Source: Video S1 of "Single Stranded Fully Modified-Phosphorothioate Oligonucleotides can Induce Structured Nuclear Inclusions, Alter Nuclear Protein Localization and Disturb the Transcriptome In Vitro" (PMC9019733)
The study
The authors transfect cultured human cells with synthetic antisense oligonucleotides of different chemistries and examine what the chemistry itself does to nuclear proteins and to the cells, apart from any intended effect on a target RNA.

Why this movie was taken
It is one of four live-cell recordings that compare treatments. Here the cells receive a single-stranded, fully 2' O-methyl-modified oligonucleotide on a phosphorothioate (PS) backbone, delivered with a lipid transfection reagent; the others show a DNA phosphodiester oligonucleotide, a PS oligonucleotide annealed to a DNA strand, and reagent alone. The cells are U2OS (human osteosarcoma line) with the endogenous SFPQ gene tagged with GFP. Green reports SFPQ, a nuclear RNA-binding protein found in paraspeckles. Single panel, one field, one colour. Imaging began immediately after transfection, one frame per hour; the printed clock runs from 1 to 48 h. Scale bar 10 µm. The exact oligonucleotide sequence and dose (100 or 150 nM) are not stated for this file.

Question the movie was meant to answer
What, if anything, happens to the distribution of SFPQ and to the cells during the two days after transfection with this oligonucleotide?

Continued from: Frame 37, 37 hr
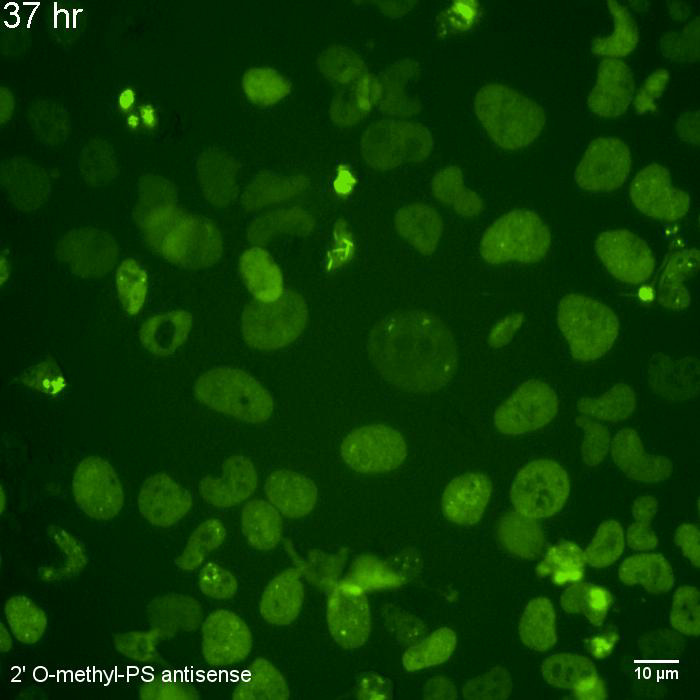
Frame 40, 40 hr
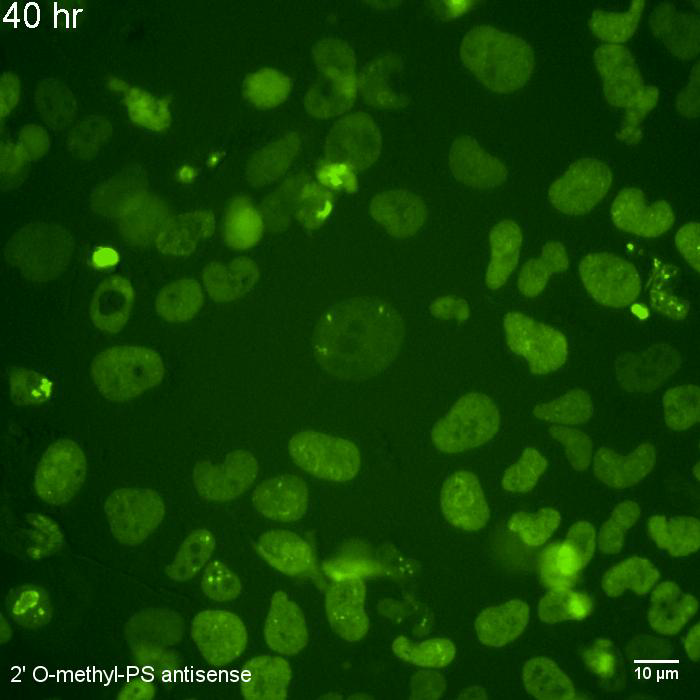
SFPQ assembly and nuclear collapse continue, but cells still divide. Three diffuse nuclei each give way to a pair: one passes through a hazy stage at 38 h, with SFPQ spread around irregular brighter material, as expected in mitosis, and has two daughters by 39 h; two others yield pairs by 40 h, several of them lobed. Visible division thus remains linked to nuclei that had kept their diffuse SFPQ.

Loaded nuclei follow the other path. One with foci shrinks to a bright ball between 37 and 39 h, while a dim one turns granular by 38 h and then becomes small fragments. The straight rods collapse into a dense crescent by 38 h, so ordered assemblies again lose their form as the nucleus fails.

Assembly also takes new shapes. One arc of granules becomes a fan of short rods, and a nucleus diffuse at 39 h holds a thick, bright ring at 40 h. Two others gain faint rings within persisting diffuse SFPQ, perhaps around nucleoli, though no nucleolar marker confirms this.

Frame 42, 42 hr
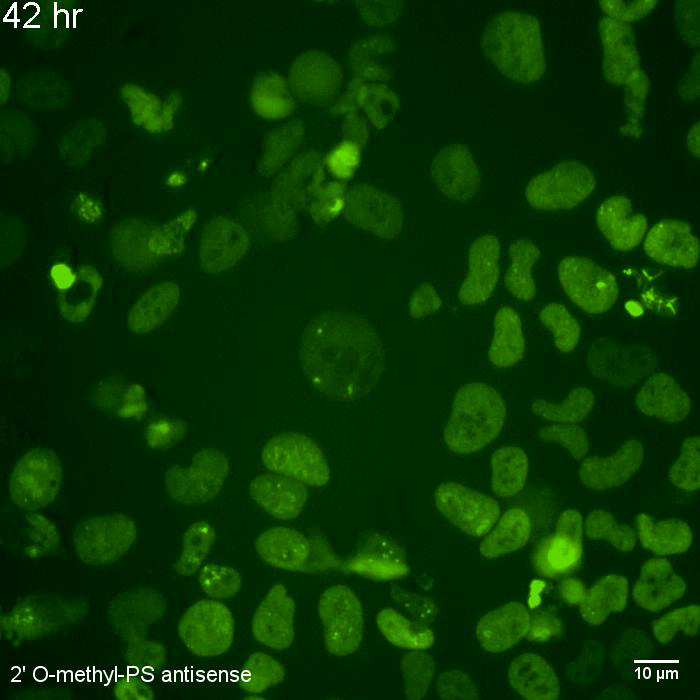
SFPQ assemblies now diverge within the same two hours, some becoming more ordered while others fail. The fan of short rods opens into separate, straight, branching needles with little SFPQ between them, again fitting ordered polymerisation that drains the diffuse pool. The thick ring instead breaks into angular pieces by 41 h, and by 42 h granules and hazy SFPQ fill a spindle-shaped area, so the nuclear boundary has probably failed. A faint curved strand elsewhere persists while its nucleus stays diffuse and intact, showing that small assemblies can be tolerated for hours.

Collapse continues: a bright, hazy cell becomes a granular body, then one dense lump, and a dim diffuse nucleus is apparently replaced by a shrunken granular one between 41 and 42 h.

A large diffuse nucleus gives two lobed daughters at 41 h that are smoother by 42 h, so some lobing is transient. Another becomes two small hazy bodies with bright patches, probably dividing, although fragmentation is possible.

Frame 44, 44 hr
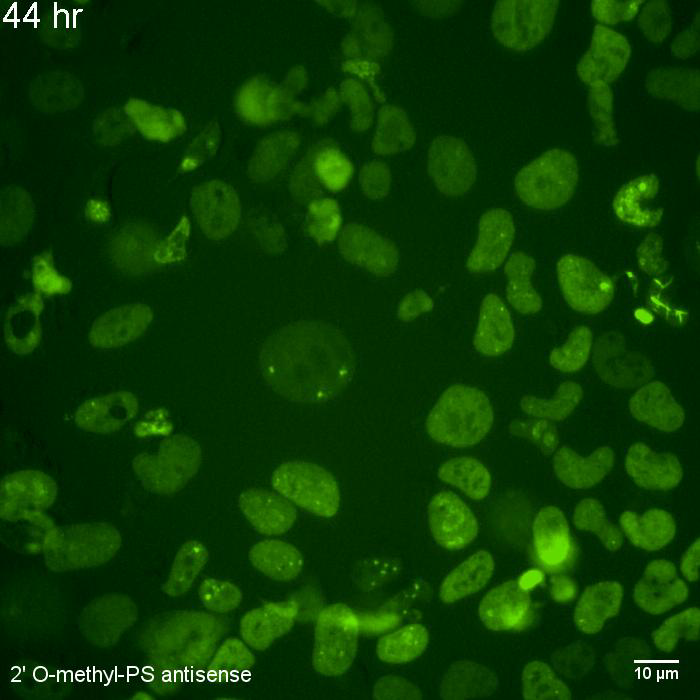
SFPQ assembly can now separate probable sister cells soon after division. The two hazy bodies from 42 h become distinct nuclei by 43 h, which favours division over fragmentation. By 44 h one has shrunk into bright clumps, while the other remains intact around a dark hole with only small foci. Uneven oligonucleotide inheritance or a chance nucleation event could explain this, but neither is visible.

Two neighbouring interphase nuclei, diffuse at 42 h, also convert abruptly. One fills with coarse granules at 43 h, then becomes a crescent holding a bright mesh; the other turns granular and appears to shrink to a small remnant by 44 h.

Rings form at different costs. A slender curved nucleus gains two, perhaps around nucleoli, as its diffuse SFPQ fades and its outline weakens, whereas the nucleus with a faint ring develops clearer, nested curves yet stays intact. Assembly geometry alone therefore does not set the outcome. A large diffuse nucleus becomes a broad haze at 44 h, possibly entering mitosis.

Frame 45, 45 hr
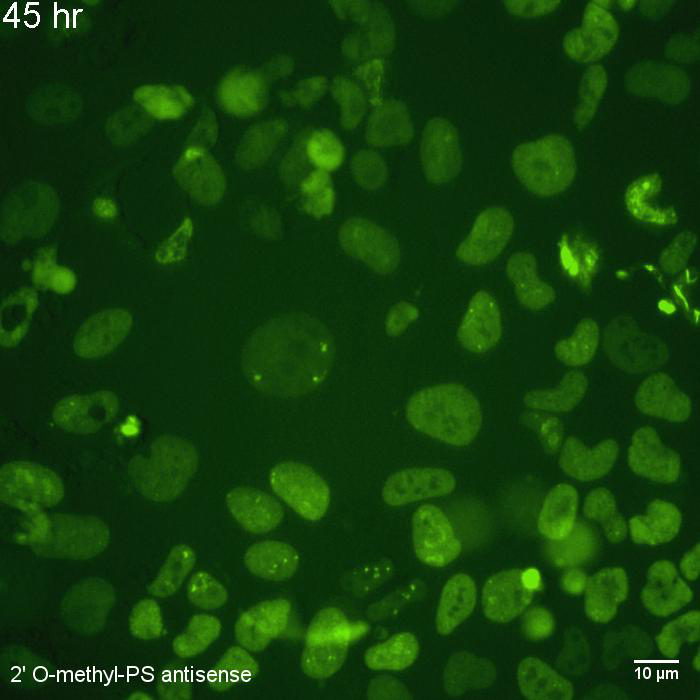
SFPQ assembly and nuclear collapse can still fit within one hour. A large oval nucleus, diffuse at 44 h apart from one bright focus and fine specks, is apparently replaced by a ragged, spiky mass of SFPQ around a dense lump. The focus might have seeded rapid assembly, but other nuclei carry foci for hours. The loaded stage was missed, so failure before clumping also remains possible.

The broad haze at 44 h is replaced by two compact nuclei with diffuse SFPQ, which supports mitosis followed by reimport. The probable sister cells diverge further: the collapsed one condenses from several clumps to a small dense remnant, probably late apoptosis, while the other stays intact around its dark hole.

Existing assemblies change less. The nested-curve nucleus keeps its outline, the mesh-filled crescent persists, and the needles remain as scattered rods without a clear nucleus, suggesting that ordered SFPQ assemblies can outlast the boundary that held them. Many neighbours still keep diffuse SFPQ.

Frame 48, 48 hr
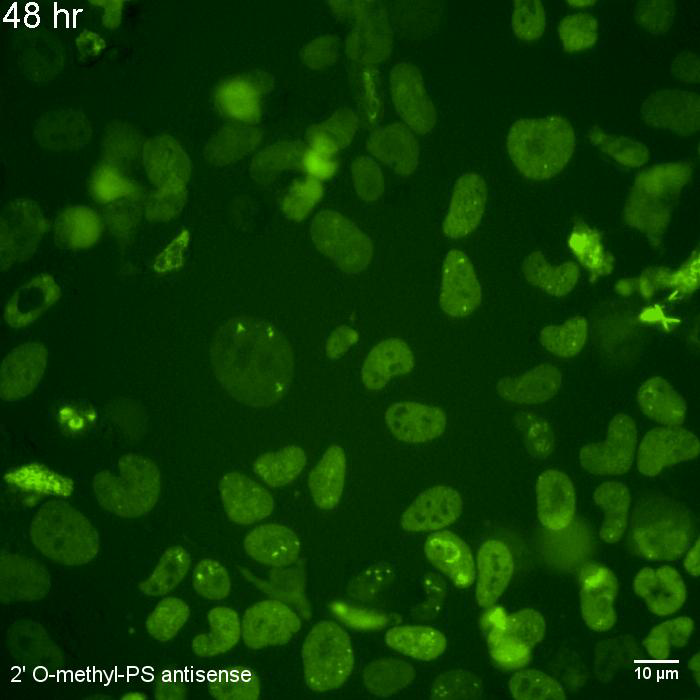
SFPQ assembly and collapse come later in one probable sister than in the other, but they reach both. The sister that was intact around its dark hole at 45 h fills with coarse granules by 46 h and is a cluster of dense bodies by 47 h. The divergence I stressed at 44 and 45 h was therefore a delay, not escape, consistent with shared oligonucleotide exposure and variable timing of nucleation. Another nucleus, largely diffuse at 46 h, gains bright patches by 47 h and narrows into a dense mesh by 48 h.

Cells with diffuse SFPQ still divide. One shows a dark chromosomal band amid released SFPQ at 46 h and has two daughters by 47 h. Another yields two irregular nuclei that are smoother at 48 h, with dark holes reappearing, probably re-forming nucleoli. Yet the culture is no longer expanding: the field holds roughly 95 to 100 nuclear objects, remnants included, much as at 24 h, so losses now roughly balance births, with some cells also crossing the field's edges.

The nested curves sharpen inside an intact nucleus. At two days, the culture thus mixes cycling cells, tolerated assemblies and collapsed nuclei. Comparison with other treatments is needed to attribute this to chemistry.

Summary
SFPQ normally moves through the nucleoplasm, with a fraction probably in paraspeckles. At 1 to 2 h it is diffuse, spares probable nucleoli and forms only small foci. One nucleus gathers SFPQ into a clump at 6 h, a mesh by 8 h, rods by 14 h and a filament basket by 20 h. Other nuclei gain granules or beaded strands from about 10 h, and conversion spreads after 18 h. In other work PS oligonucleotides bind DBHS proteins, and gapmers that mislocalise NONO cause nucleolar stress and apoptosis (PMC13385997), so the oligonucleotide probably scaffolds these assemblies, although it is unseen.

One granule-bearing nucleus collapses by 14 h. From about 21 h, loaded nuclei repeatedly shrink or break into ragged bodies, often within one or two hours; some pass from diffuse to collapsed between frames. This looks apoptotic, without a marker. Lost SFPQ function, capture of other proteins or oligonucleotide load could each be the cause. Cells with diffuse SFPQ keep dividing, but the number of nuclei stalls near 100 from about 18 h. At 48 h normal-looking, assembly-bearing and collapsed nuclei coexist.

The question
SFPQ leaves its diffuse pool for granules, strands, rods and rings in a growing minority of nuclei, and many loaded nuclei then fail. The redistribution is clear: compare 1 h with 20, 31, 40 and 48 h. The link to death is partial: granules precede collapse between 35 and 37 h, but some loaded nuclei survive and some collapses lack a visible loaded stage. The comparison movies support an effect of this oligonucleotide. Approximate counts of nuclei rise from 55 to 193 with reagent alone, 67 to 200 with the DNA phosphodiester oligonucleotide and 48 to 181 with the annealed PS oligonucleotide, against 76 to 95 here. At 48 h about 19 granular objects, remnants included, are present here and 5 to 8 in each comparison, so occasional clumped or dying nuclei are background. Lobed nuclei are common in the comparisons too and are not specific to this treatment. The annealed oligonucleotide still gives one needle-filled nucleus from about 12 to 40 h, so annealing weakens the effect without abolishing it. One field per treatment cannot exclude field-to-field variation, nor separate the 2' O-methyl sugar from the PS backbone.

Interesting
First, SFPQ assemblies progress from granules to straight rods or needles, some outlasting a clear nuclear boundary (42 to 45 h). This suggests ordered polymers rather than liquid droplets, and purified NONO/SFPQ does form ordered coiled-coil filaments (PMC12848012). I am moderately confident; FRAP, electron microscopy and coiled-coil mutants could test it.

Second, conversion can be abrupt and unevenly timed: two probable sisters collapse about three hours apart (44 and 47 h). One nucleus even loses most of a clump by 35 h, then fills with granules at 36 h and collapses at 37 h. Nucleation may be rate-limiting, or the oligonucleotide may be inherited unequally. Abruptness is well supported, its cause is not; tracking labelled oligonucleotide through divisions would separate these.

Third, one dim nucleus enlarges without dividing, from about 12 µm across at 1 h to about 19 µm by 31 h, and survives to 48 h with a few growing clusters, mostly near its edge. A large, perhaps polyploid nucleus may dilute SFPQ and oligonucleotide, or peripheral assemblies may be less harmful. Against a simple size effect, another large, dim nucleus fills with granules at 22 h and is ragged by 24 h. Confidence is low; DNA-content staining with lamin and caspase reporters across many cells would test it.

